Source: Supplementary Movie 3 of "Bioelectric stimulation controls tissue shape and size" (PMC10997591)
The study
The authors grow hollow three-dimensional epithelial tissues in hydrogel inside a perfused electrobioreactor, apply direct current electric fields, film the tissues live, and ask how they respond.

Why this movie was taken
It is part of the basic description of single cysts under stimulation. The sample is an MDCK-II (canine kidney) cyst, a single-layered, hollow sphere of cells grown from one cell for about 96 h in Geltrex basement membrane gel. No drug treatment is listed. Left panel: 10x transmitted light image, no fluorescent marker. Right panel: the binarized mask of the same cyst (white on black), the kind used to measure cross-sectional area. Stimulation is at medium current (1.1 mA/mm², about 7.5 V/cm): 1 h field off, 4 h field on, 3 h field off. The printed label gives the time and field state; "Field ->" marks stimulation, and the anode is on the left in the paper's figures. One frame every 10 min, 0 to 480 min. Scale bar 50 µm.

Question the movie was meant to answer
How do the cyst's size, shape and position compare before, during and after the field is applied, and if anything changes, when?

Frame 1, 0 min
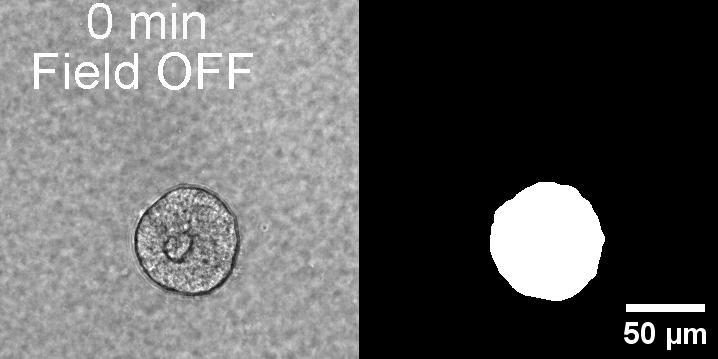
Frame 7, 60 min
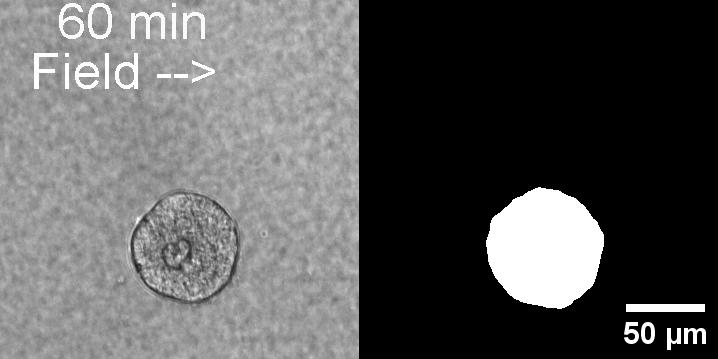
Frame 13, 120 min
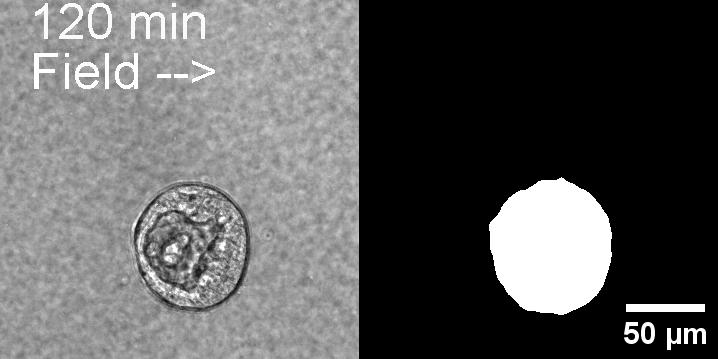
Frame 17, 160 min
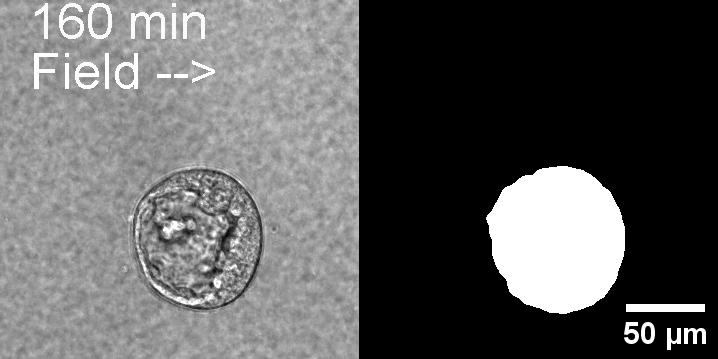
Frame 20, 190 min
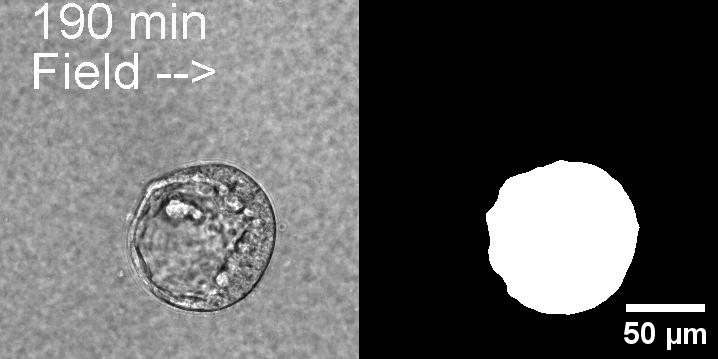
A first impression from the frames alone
A compact cyst begins to inflate within about 10 min of field onset, then speeds up as its lumen opens. Seen: cross-section grows under 1% per 10 min before the field, then about 4% per 10 min from the first field interval, and faster after 120 min. Clefts appear beside the small round body by 80 min and join into one cavity by 120 min. Established: ions moved into a sealed lumen draw water osmotically. Inference: onset is too quick for proliferation to be the main cause and suggests that the field acts on ion entry. The later acceleration may mean that a folded or closed apical surface must first open, after which the wall resists less. One cyst with slow spontaneous growth beforehand cannot prove causation.

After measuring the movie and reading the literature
Nearly solid kidney cyst inflates on field onset
When the electric field comes on, this almost solid kidney cyst starts swelling within about 10 to 15 minutes and later swells faster as a fluid cavity opens; the paper already reports the swelling and its timing, and at least one cyst with an already open cavity also speeds up.

What could not be tested comes first. This is one cyst, in one plane, without sham current, inhibitors or 3D volume. No second nearly solid cyst was found, so lumen opening as a gate cannot be tested properly.

The cyst starts almost solid in view, with one small body at its centre. Before the field, tracing its dark rim gives growth of 0.6-1.05% per 10 min with little scatter. In the first 10 min of field the area rises 3.0-3.5% by three measures, then mostly 3-4%. The cleaner trace puts onset 0-15 min after switch-on; the noisy mask alone would allow about 30. The later speed-up is real but modest, 1.2-1.6 times in relative area. The sharp kink near 110-120 min coincides with a change of focus between frames 11 and 12, which also makes the cavity suddenly clearer.

By 120 min, hand outlines put 72-83% of the added volume in the lumen. At 70 min the visible lumen accounts for less than half of a very small gain, so the first swelling could be partly in the cells or in clefts I cannot outline.

The first half of the interpretation, field-driven ion entry and not proliferation, is not seen in this movie, but the paper makes the same case with populations. Inflation starts within 20 min, controls are nearly flat, and inhibitors of CFTR, Na+/K+-ATPase and NKCC reduce it. Prompt onset also appears in both opened movies with a steady baseline, 4 and 5.

The second half, that a closed apical surface must open before growth speeds up, is weakened but not refuted. Of two undrugged cysts whose lumens are plainly open before the field, Movie 4 clearly accelerates and Movie 5 does so only weakly, with a clipped outline. Movie 2, with a small lumen, accelerates but has no baseline. The open, blebbistatin-treated cyst of Movie 6 does not accelerate, which favours the reader's idea, although the drug and unseen field start confound it. The authors' 1D model, a thin shell, also curves upward without any folded stage.

Elsewhere, MDCK lumens are known to be bowed inward and to enlarge when secretion is stimulated, and forced inflation fuses separate MDCK lumens within minutes. The nearest result is the source paper itself. What remains is one anecdotal closed-lumen cyst. This is mainly a good example of the paper's published result. Supplementary Figs. 4-6 and 8 were not viewed as images.

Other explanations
1. A closed or folded apical surface must open before growth speeds up (first reader). For: opening and speed-up overlap in this cyst (1 of 1 closed cysts); open Movie 5 accelerates only weakly; open, blebbistatin-treated Movie 6 decelerates then fluctuates (volume slope 0.30, 0.26, 0.21, 0.16, then 0.20-0.26), though its true field start is not shown. Against: open Movie 4 accelerates. Required: about 12%; contributes: about 30%.
2. Cell swelling instead of lumen filling at the very start. For: at 70 min the outlined lumen gain is only 0.01-0.02 of 0.05 V60; wall estimate reaches 1.04-1.07 by 120 and 1.16-1.27 by 190 min. Against: thin clefts may be missed, an off-centre lumen breaks the sphere assumption, lumen dominates by 120 min, and walls thin in confocal Movies 1 and 2. About 25% for the first 10-20 min, 7% as the main source by 120 min.
3. Segmentation or focus artefact. Explains the mask jump at 30 min and dip at 100-120 min, not an onset seen by three tracings: under 3%. That there is a distinct kink at about 120 min, not smooth acceleration, is artefact: about 30%.
4. Flattening in one plane. Not testable here; 3D confocal sections in the paper give nearly 3x volume. Under 5%.
5. Spontaneous growth. Pre-field 0.6-0.8% per 10 min against 3-4% after; control nearly flat. Under 3%.
6. Heating or flow change at switch-on. Not testable here; the paper's inhibitor data argue against it as the main cause. About 5%.

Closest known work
PMC10997591 (opened; source paper, nearest): same movie, same prompt onset, same ion/osmosis interpretation, with control and inhibitor tests. Differs only in not discussing, in what I read, a nearly closed starting lumen. PMC8460836 (opened, passages): MDCK lumens can be irregular and bowed inward; ddAVP for 4 h enlarges lumen area with little change in cell thickness. No field, no inflation kinetics. PMC12238380 (opened, passages): micropipette inflation of two-lumen MDCK cysts drives lumen fusion within minutes, the nearest parallel to clefts merging. No field. Other hits read only as titles and openings. What is left as new: at most one anecdotal case of a nearly closed cyst opening under field.

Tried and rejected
Fixed-threshold confocal masks leaked into particles and lost thin walls. A circular-path tracer worked on the main movie and on Movie 1 to 100 min but failed on 2, 4, 5 and the start of 6; replaced in a check. Movie 4 onset size depends on threshold: first step about 4, 5 and 11% at thresholds 7, 9 and 12; the acceleration after it holds at all three. Movie 5 outline is clipped by a neighbour and the label. Movies 4 and 5 carry a printed '1V/cm' label, which does not match the paper's medium-field value, so their rates are not compared with the main movie's. Movie 1 area already rises at 20 min, one frame before its label (1.009, 1.041, 1.129 at 10, 20, 30 min); not used for latency. Movie 2 has no pre-field baseline. The late main-movie edge trace flips between edges after about 150 min, which weakens its 120-220 min slope. Decline from 250 min with the field still on is outside this finding.

